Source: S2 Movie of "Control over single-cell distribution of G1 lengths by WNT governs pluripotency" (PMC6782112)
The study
The authors film single human embryonic stem cells (hESCs) carrying a cell-cycle reporter, measure how long each cell spends in each cell-cycle phase, and ask whether this relates to what the cells become on differentiation.

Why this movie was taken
It is part of the basic description of cell-cycle timing in self-renewing cells, and shows cells being tracked. H9 hESCs carry the FUCCI reporter (mCherry-CDT1 and mAG-GEMININ, from a lentivirus) and grow in mTeSR1 medium on Matrigel, without differentiation. By design, cells have no colour in early G1, are red in mid/late G1 and green in S/G2/M. Tracking was manual; G1 was scored from red on to green on, S/G2/M from red off to green off. Small white and blue dots on some cells appear to be tracking marks; the paper does not explain their colours. Single panel, confocal microscope, one frame every 10 min; the printed clock runs from 00:00:00 to 14:50:00 (h:min:s). No scale bar is given.

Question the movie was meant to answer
How does the reporter colour of each tracked cell, and of any daughters, change over time, and how long does each colour last?

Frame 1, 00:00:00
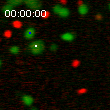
These human embryonic stem cells are dividing asynchronously under self-renewing conditions, and two FUCCI fusion proteins report where each one is in its cycle. Both are read through destruction: from other work, APC/C-Cdh1 degrades GEMININ from late mitosis through G1, and in the original FUCCI design SCF-Skp2 degrades the CDT1 fragment from S phase onward (PMC10958192). mCherry-CDT1 therefore builds up in mid/late G1, mAG-GEMININ through S/G2/M, and a newborn early-G1 cell is expected to carry neither. Pluripotent cells are known for a short G1, so the experiment follows individual cells and daughters to time each phase.

At the start, the field already mixes phases. mAG-GEMININ-positive nuclei somewhat outnumber mCherry-CDT1-positive ones, as expected if cells spend much of the cycle in S/G2/M, though dark cells cannot be counted. One faint cell near the upper right edge carries both signals, so it is probably crossing from G1 into S. The GEMININ nuclei are mostly larger than the compact CDT1 nuclei, consistent with growth and DNA replication.

Both tracked cells are in S/G2/M. The white-marked one is especially large, with dim, spread-out GEMININ; it may be late in G2 or entering mitosis as its nuclear envelope breaks down, but focus could also explain this. Its division would settle that.

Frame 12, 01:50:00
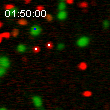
The white-marked cell has divided, which supports the earlier reading that it was in mitosis. At 00:20 its dim GEMININ filled a large rounded outline with a trace of CDT1; by 00:30 it was two small daughters without detectable GEMININ. Such abrupt loss fits APC/C-driven destruction at mitotic exit. Both daughters already carry very faint CDT1 at 00:30, clearer at 00:40, and it strengthens together in them as they move apart. Any dark early G1 therefore lasted less than about 10 minutes here.

A second cell, near the upper right edge, repeats this. Its compact GEMININ nucleus spreads and dims at 00:40, probably at nuclear envelope breakdown, stays diffuse until 01:20 and is gone by 01:30. Two faint CDT1 patches, probably its daughters, appear by 01:40 to 01:50 on either side of an older G1 cell.

Two neighbouring G1 cells to the upper left of the blue-marked cell are now crossing into S phase: from about 01:00 their CDT1 fades and a mixed signal appears, probably as CDT1 destruction overtakes synthesis while GEMININ accumulates. Their near-synchrony suggests they are sisters, though their birth was not filmed. The blue-marked cell remains in S/G2/M, and the two isolated cells at lower right stay in G1.

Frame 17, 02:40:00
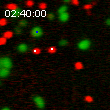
The pair of probable sisters to the upper left of the blue-marked cell is completing the move from G1 into S phase. Their CDT1 falls steadily, and by 02:40 mainly a weak GEMININ signal remains, with the lower cell slightly ahead. A third cell farther to the upper right follows the same course, still carrying both signals. CDT1 loss takes well over an hour here, far slower than GEMININ loss at division. Continuing destruction with little new reporter would explain this, while GEMININ must build up by synthesis after APC/C-Cdh1 is switched off. Both reporters are therefore dim at the crossing, so GEMININ onset and CDT1 loss are separate, gradual events that are hard to time exactly.

The white-marked daughters remain in G1 about two hours after birth. Their CDT1 grows stronger and their nuclei somewhat larger, nearly in step, as expected while CDT1 is stable. The blue-marked cell stays in S/G2/M, large and round, with no sign of division.

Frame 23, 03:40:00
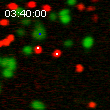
The blue-marked cell is probably entering mitosis. Its GEMININ stays in a compact, round nucleus until 03:20. By 03:30 the signal is dimmer and fills a larger outline, which is teardrop-shaped at 03:40. Nuclear envelope breakdown would explain this within one frame interval, as nuclear GEMININ spills into the cytoplasm and is diluted. The persisting signal suggests that APC/C-driven destruction has not yet cleared it. The white-marked mother looked similar shortly before dividing, which makes a focus shift less likely, but no daughters are visible yet.

The probable sisters to its upper left, and the third crossing cell, now show GEMININ with little or no CDT1, so they have entered S phase. Their GEMININ is still weak, as expected if it builds up gradually by synthesis.

The white-marked daughters keep strong CDT1 and show no GEMININ, so their G1 has lasted at least three hours. The two isolated cells at lower right also remain CDT1-positive, perhaps slightly dimmer, which could be an early hint of S-phase entry.

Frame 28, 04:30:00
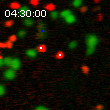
The blue-marked cell is leaving mitosis. Its GEMININ stays dim and spread through the enlarged outline until 04:20, then drops sharply by 04:30, leaving two faint, mixed patches above and below the mark that are probably separating daughters. This supports the earlier reading of mitotic entry. About 50 minutes of persistence followed by loss within one frame interval fits a cell held before anaphase by the spindle checkpoint, until APC/C activation destroys GEMININ.

The isolated GEMININ-positive cell to the right now probably enters mitosis as well. Its compact nucleus elongates by 04:10 to 04:20, then at 04:30 the signal is dimmer and fills a larger, irregular outline, consistent with nuclear envelope breakdown.

Two G1 cells near the upper right edge are starting S phase, their CDT1 fading to a weak mixed signal. The two lower-right cells dim further, strengthening that hint of S-phase entry. The white-marked daughters keep strong CDT1, so their G1 now approaches four hours.

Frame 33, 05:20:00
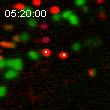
The blue-marked cell has finished dividing, confirming mitotic exit: by 04:40 two small daughters without detectable GEMININ lie apart, each with faint CDT1 that strengthens in parallel through 05:20. As in the white-marked family, almost no dark early G1 separates the two reporters. In HeLa cells, APC/C-Cdh1 keeps Skp2 low (PMC2635356), the ligase subunit that targets the original CDT1 reporter, so one switch could both remove GEMININ and let CDT1 build up; re-import into new nuclei may concentrate it too.

The white-marked daughters still hold strong CDT1 about 4 h 50 min after birth, but faint nuclear GEMININ is now appearing in both, from about 04:30 to 05:00, before CDT1 has clearly fallen. APC/C-Cdh1 is therefore probably losing activity already; in other cells that precedes S phase by about an hour (PMC7736809). GEMININ onset may mark this switch rather than replication itself.

The isolated GEMININ cell at right repeats the mitotic sequence. Its signal fills the enlarged outline until 05:10, then collapses by 05:20 to a faint, broad trace, probably anaphase or later, though separate daughters are not yet resolved.

Several cells at the left are starting S phase, their CDT1 fading to a mixed signal at different rates. The remaining lower-right cell is now mixed as well, supporting its suspected S-phase entry.

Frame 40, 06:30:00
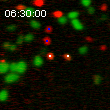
The white-marked sisters are reaching the end of G1, about six hours after birth. The right sister's CDT1 falls steadily from about 05:20 and its signal is mixed by 06:20 to 06:30, so CDT1 destruction is probably overtaking synthesis as GEMININ accumulates. The left keeps stronger CDT1 but also starts to dim from about 06:00 to 06:10. In both, CDT1 falls only after GEMININ has begun to rise, as expected if APC/C-Cdh1 shutdown lets both GEMININ and the CDT1 ligase subunit Skp2 accumulate. Their G1 phases look similar in length but not identical, which would fit a shared inherited state plus small differences in when each cell commits to S phase.

The isolated cell at right did divide: its GEMININ trace is gone by 05:30, and two separated daughters show faint CDT1 from 05:40, strengthening through 06:30. Here too the dark early G1 lasts only about a frame or two. The blue-marked daughters remain in G1, with CDT1 building slowly.

The mixed cells at the left have lost most of their CDT1 and show weak GEMININ, so they are entering S phase. The remaining lower-right cell follows, more slowly.

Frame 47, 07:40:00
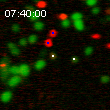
The white-marked sisters are crossing from G1 into S phase, the right one ahead. Its CDT1 is already weak and mixed with GEMININ by 07:00, and GEMININ dominates its faint signal by 07:30. The left sister reaches a similar mixed state around 07:20 to 07:40. A lag of roughly half an hour after about six hours of CDT1-positive G1 supports closely matched but not identical commitment. Both are now very dim, as expected when CDT1 is being destroyed before much GEMININ has been made.

The blue-marked daughters strengthen CDT1 together about three hours after birth, and the younger pair at right does the same, so both families remain in G1. The mixed cells at the left and the lower-right cell now show mainly GEMININ, completing S-phase entry.

A GEMININ-positive cell at the far left edge is probably in mitosis: its signal dims and spreads from 06:40 and stays diffuse to 07:40, resembling earlier envelope breakdown, though no daughters are visible and neighbours overlap it.

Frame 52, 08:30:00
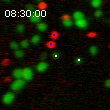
The white-marked sisters are completing S-phase entry. The left one loses its remaining CDT1 between 07:40 and about 08:10, leaving a weak GEMININ halo like the one its right sister already shows. The half-hour lag has thus carried through to CDT1 clearance. Both stay very dim, so little GEMININ has accumulated since APC/C-Cdh1 was presumably switched off.

The far-left cell probably has left mitosis, supporting the earlier reading. Its diffuse GEMININ vanishes between 07:40 and 07:50, and two separate patches of faint CDT1 appear in its place by 08:00 to 08:10, then persist. They are likely its daughters, though a neighbouring CDT1-positive cell at the edge confuses the upper one.

A G1 cell near the top, touching a GEMININ-positive neighbour, is fading steadily to a mixed signal, so it is probably starting S phase; some of the GEMININ may be its neighbour's. The blue-marked daughters keep strong, matched CDT1 almost four hours after birth, so they remain in G1.

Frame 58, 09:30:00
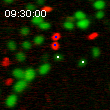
The white-marked sisters are now in S phase and slowly accumulating GEMININ. Their halos strengthen only slightly by 09:30, the right one marginally ahead, so the order in which they left G1 persists. Nearly two hours after the right sister became mainly GEMININ-positive, both remain much dimmer than most S/G2/M neighbours. This supports gradual build-up by synthesis, so brightness may roughly track time since APC/C-Cdh1 was switched off, although reporter expression and focus differ between cells.

The blue-marked daughters hold strong, matched CDT1 about five hours after birth, but the first faint GEMININ is now appearing, from about 09:00 in the lower sister and shortly afterwards in the upper. As in the white-marked family, GEMININ starts to rise while CDT1 is still near its peak, which suggests that APC/C-Cdh1 is losing activity before CDT1 destruction is evident.

The G1 cell near the top keeps losing CDT1. By 09:10 only a weak mixed signal remains, and by 09:30 it is fainter still, strengthening the reading of S-phase entry; its neighbour's GEMININ still overlaps it. The probable far-left daughters gain some CDT1, as expected if G1 is progressing. No new division is visible.

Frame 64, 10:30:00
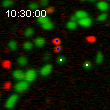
The lower blue-marked sister is leaving G1, while its twin still holds CDT1. The lower cell's CDT1 weakens from about 09:40 and falls to roughly half its peak by 10:30, when its signal is mixed, probably as ligases destroy CDT1 while GEMININ keeps building. This is almost six hours after birth, close to the age at which the white-marked sisters passed through the same change. Its twin also gains GEMININ, more weakly, with only slight CDT1 loss. Again one sister leads, which supports similar but not identical commitment, although two families cannot show how general this is. The adjacent sister's nearly steady CDT1 makes a shared focus shift an unlikely explanation.

The white-marked sisters build GEMININ slightly further but remain dim, so they are still progressing through S/G2.

Near the top, the fading cell beside its GEMININ-positive neighbours now shows mainly GEMININ, completing S-phase entry. Another G1 cell, beside the clock, loses most of its CDT1 and becomes mixed. The probable far-left daughters instead strengthen CDT1, so they remain in G1. No new division is visible.

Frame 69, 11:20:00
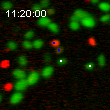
The blue-marked sisters are drawing further apart at the end of G1. The lower cell's CDT1 keeps falling until it only about matches its GEMININ by 11:20, so destruction has overtaken synthesis while GEMININ builds. Its twin keeps strong CDT1 about 6 h 40 min after birth, reduced by about a quarter from 10:10, with GEMININ rising slowly beneath it. The lag is therefore already about an hour, longer than the white-marked pair's half hour, so sister matching is looser than my earlier wording suggested.

In the GEMININ-positive cluster at upper right, the uppermost cell probably enters mitosis. Its nucleus is compact until 10:50, then by 11:00 its GEMININ dims and fills a broader outline that persists to 11:20, as in earlier envelope breakdowns. No daughters are visible yet.

The cell beside the clock shifts further toward GEMININ, while the probable far-left daughters strengthen CDT1 and remain in G1. The white-marked sisters stay in S/G2 with GEMININ still modest.

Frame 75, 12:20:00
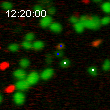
Both blue-marked sisters are now leaving G1, out of step. The lower one has lost most of its CDT1 by about 11:40 to 11:50 and shows only weak GEMININ, so it has entered S phase. Its twin's CDT1 falls faster from about 11:40 and is dim and mixed by 12:20, a state the lower cell reached at about 11:20. The lag is therefore roughly an hour, about twice that of the white-marked pair, so shared birth and surroundings did not fix G1 length exactly. The CDT1-positive cell at right also fades toward a mixed signal, probably starting S phase. It is a daughter of the isolated cell that divided there earlier, so it carried CDT1 for over six and a half hours, much like the tracked cells.

In the upper-right cluster, the uppermost cell keeps diffuse GEMININ until 12:00, then loses it by 12:10. Two faint CDT1 patches by 12:20 are probably its daughters, supporting the mitotic reading, although overlap hides the separation. The brightest neighbour then dims and spreads at 12:10, probably its own envelope breakdown.

The white-marked sisters keep building GEMININ as their nuclei enlarge, consistent with progress through S/G2.

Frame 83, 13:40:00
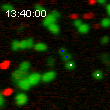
The upper blue-marked twin completes its delayed entry into S phase. Its CDT1 declines until only weak GEMININ remains by about 13:10 to 13:20, some 80 minutes behind its sister, so the gap persists through CDT1 clearance. The fading G1 cell at right makes the same shift, reaching mainly GEMININ as its remaining CDT1 is destroyed.

In the upper-right cluster, the second suspected mitotic cell keeps diffuse GEMININ until 13:00, drops sharply by 13:10 and has lost it by 13:20. This supports APC/C activation after roughly an hour in mitosis. A faint new CDT1 patch is probably one daughter; the other may overlap the earlier division's daughters, whose CDT1 strengthens.

Two more cells probably enter mitosis: GEMININ spreads and dims at the right edge by 12:50, and in the lower-left cluster by 13:00. Both remain diffuse at 13:30, without visible daughters, and by 13:40 the right-edge signal is fading.

The white-marked sisters gain GEMININ but remain undivided 13 hours after birth. The probable far-left daughters still hold strong CDT1, nearly six hours into G1.

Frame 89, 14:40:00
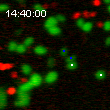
The mitotic cell in the lower-left cluster has divided, confirming the earlier reading. Its GEMININ stays diffuse through 13:50, about 50 minutes in all, then is gone by 14:00, as expected once APC/C is activated. Two faint CDT1-positive daughters are visible by 14:10 and strengthen together.

Two more cells nearby probably enter mitosis: GEMININ spreads and dims in the cell at the lower-left edge by 13:50, and in the isolated cell beside it at 14:30, after a compact nucleus at 14:20. The diffuse cell at the right edge loses its GEMININ by 13:50, which fits mitotic exit, but no daughters appear.

At upper right, the broad CDT1 patch resolves into two nuclei, giving four CDT1-positive nuclei, the number expected from the two suspected divisions.

The far-left daughters still hold strong CDT1 almost seven hours after birth, but faint GEMININ now rises in them, most clearly in the lower one, so they are probably nearing the end of G1; spread signal from the neighbouring mitotic cell may add to the lower one. The blue-marked sisters keep weak GEMININ. The white-marked sisters remain undivided at 14 hours, so about seven hours after CDT1 clearance is only a minimum for their S/G2/M.

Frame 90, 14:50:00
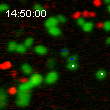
No tracked cell changes phase in this last interval. The white-marked sisters keep compact GEMININ-positive nuclei with no sign of envelope breakdown, so they remain in S/G2 about 14 hours after birth, and their full S/G2/M length stays unmeasured. The blue-marked sisters still hold only weak GEMININ, consistent with more recent S-phase entry and slow build-up.

The probable mitotic cell at the lower-left edge dims further, about an hour after its GEMININ first spread. APC/C may be starting to destroy GEMININ, but one frame without visible daughters cannot show this. Its isolated neighbour keeps diffuse GEMININ, so the suspected envelope breakdown has now lasted two to three frames.

The newborn daughters in the lower-left cluster keep faint CDT1, as expected in G1; the upper one's streaked signal probably reflects movement during scanning rather than CDT1 loss. The older far-left daughters still hold strong CDT1, now with a weak GEMININ contribution in the lower one, so its G1 is probably ending while CDT1 clearance still lies beyond the movie.

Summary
FUCCI reads the cell cycle through protein destruction. From other work, APC/C removes GEMININ from late mitosis through G1, and in the original design SCF-Skp2 removes CDT1 from S phase (PMC10958192). Here, single hESCs cycled asynchronously and moved between the two reporters at unequal speeds. GEMININ spread through enlarged cells, probably after nuclear envelope breakdown, then vanished within a frame or two as daughters formed. At the end of G1, GEMININ instead began a slow rise while CDT1 was near its peak, and CDT1 then faded over an hour or more.

The white-marked mother divided between 00:20 and 00:30. Faint GEMININ appeared in its daughters near 04:30 to 05:00, the two signals matched near 07:10 and 07:40, and CDT1 was cleared by about 07:50 and 08:10. Both were still GEMININ-positive and undivided at 14:50. The blue-marked mother probably entered mitosis near 03:30 and had two daughters by 04:40. Faint GEMININ appeared in both near 09:00 to 09:30; CDT1 was cleared by about 11:50 in the lower and 13:10 in the upper. Several untracked cells repeated the mitotic sequence, and others entered S phase.

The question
The movie answers this partly. Both mothers went from GEMININ to two CDT1-positive daughters (00:20 to 00:30; 04:30 to 04:40), and all four daughters then passed through a dim mixed state to GEMININ. CDT1 stayed visible for about 7 h 20 min and 7 h 40 min in the white pair, and about 7 h 10 min and 8 h 30 min in the blue pair. Counted from CDT1 on to the first detectable GEMININ, G1 was only about 4 to 5 h, least certain in the left white daughter, whose neighbour's signal overlaps it; by eye the onset would be scored later. S/G2/M has only minimum lengths: roughly 6 h 40 min to 7 h for the white daughters after CDT1 clearance, and about 1 h 40 min and 3 h for the blue. No daughter divided, and the mothers' S/G2/M began before filming.

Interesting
CDT1 appeared within a frame or two of division in both tracked families, leaving almost no dark early G1; three marked divisions in the study's S3 movie look the same. APC/C might stabilise CDT1 by keeping Skp2 low, or CDT1 may already reaccumulate in mitosis. I am fairly sure of the timing and unsure of the cause. Two-minute imaging with a chromatin marker, and Skp2 depletion, would test it.

GEMININ rose one and a half to three hours before CDT1 had halved. In other cells APC/C-Cdh1 inactivation precedes S phase by about an hour (PMC7736809), and it also limits Skp2, so one switch could start both changes in sequence. Where G1 ends thus depends on the reporter used. I am sure of the order, not the cause. A PCNA marker would place the true start of replication.

Sisters lost CDT1 about half an hour apart in one family and 65 to 80 minutes apart in the other. Inherited CDK2 activity or p21 might differ between sisters. The lags are clear, but two pairs prove nothing general. Many sister pairs with a live CDK2 sensor would show whether it predicts S-phase entry.

Diffuse GEMININ lasted about 50 to 70 minutes before its loss in several cells. This could be the normal length of mitosis here, a long checkpoint delay, or stress from imaging. I am moderately sure of the duration. Chromosome imaging, lower light doses and brief Mps1 inhibition would separate these.

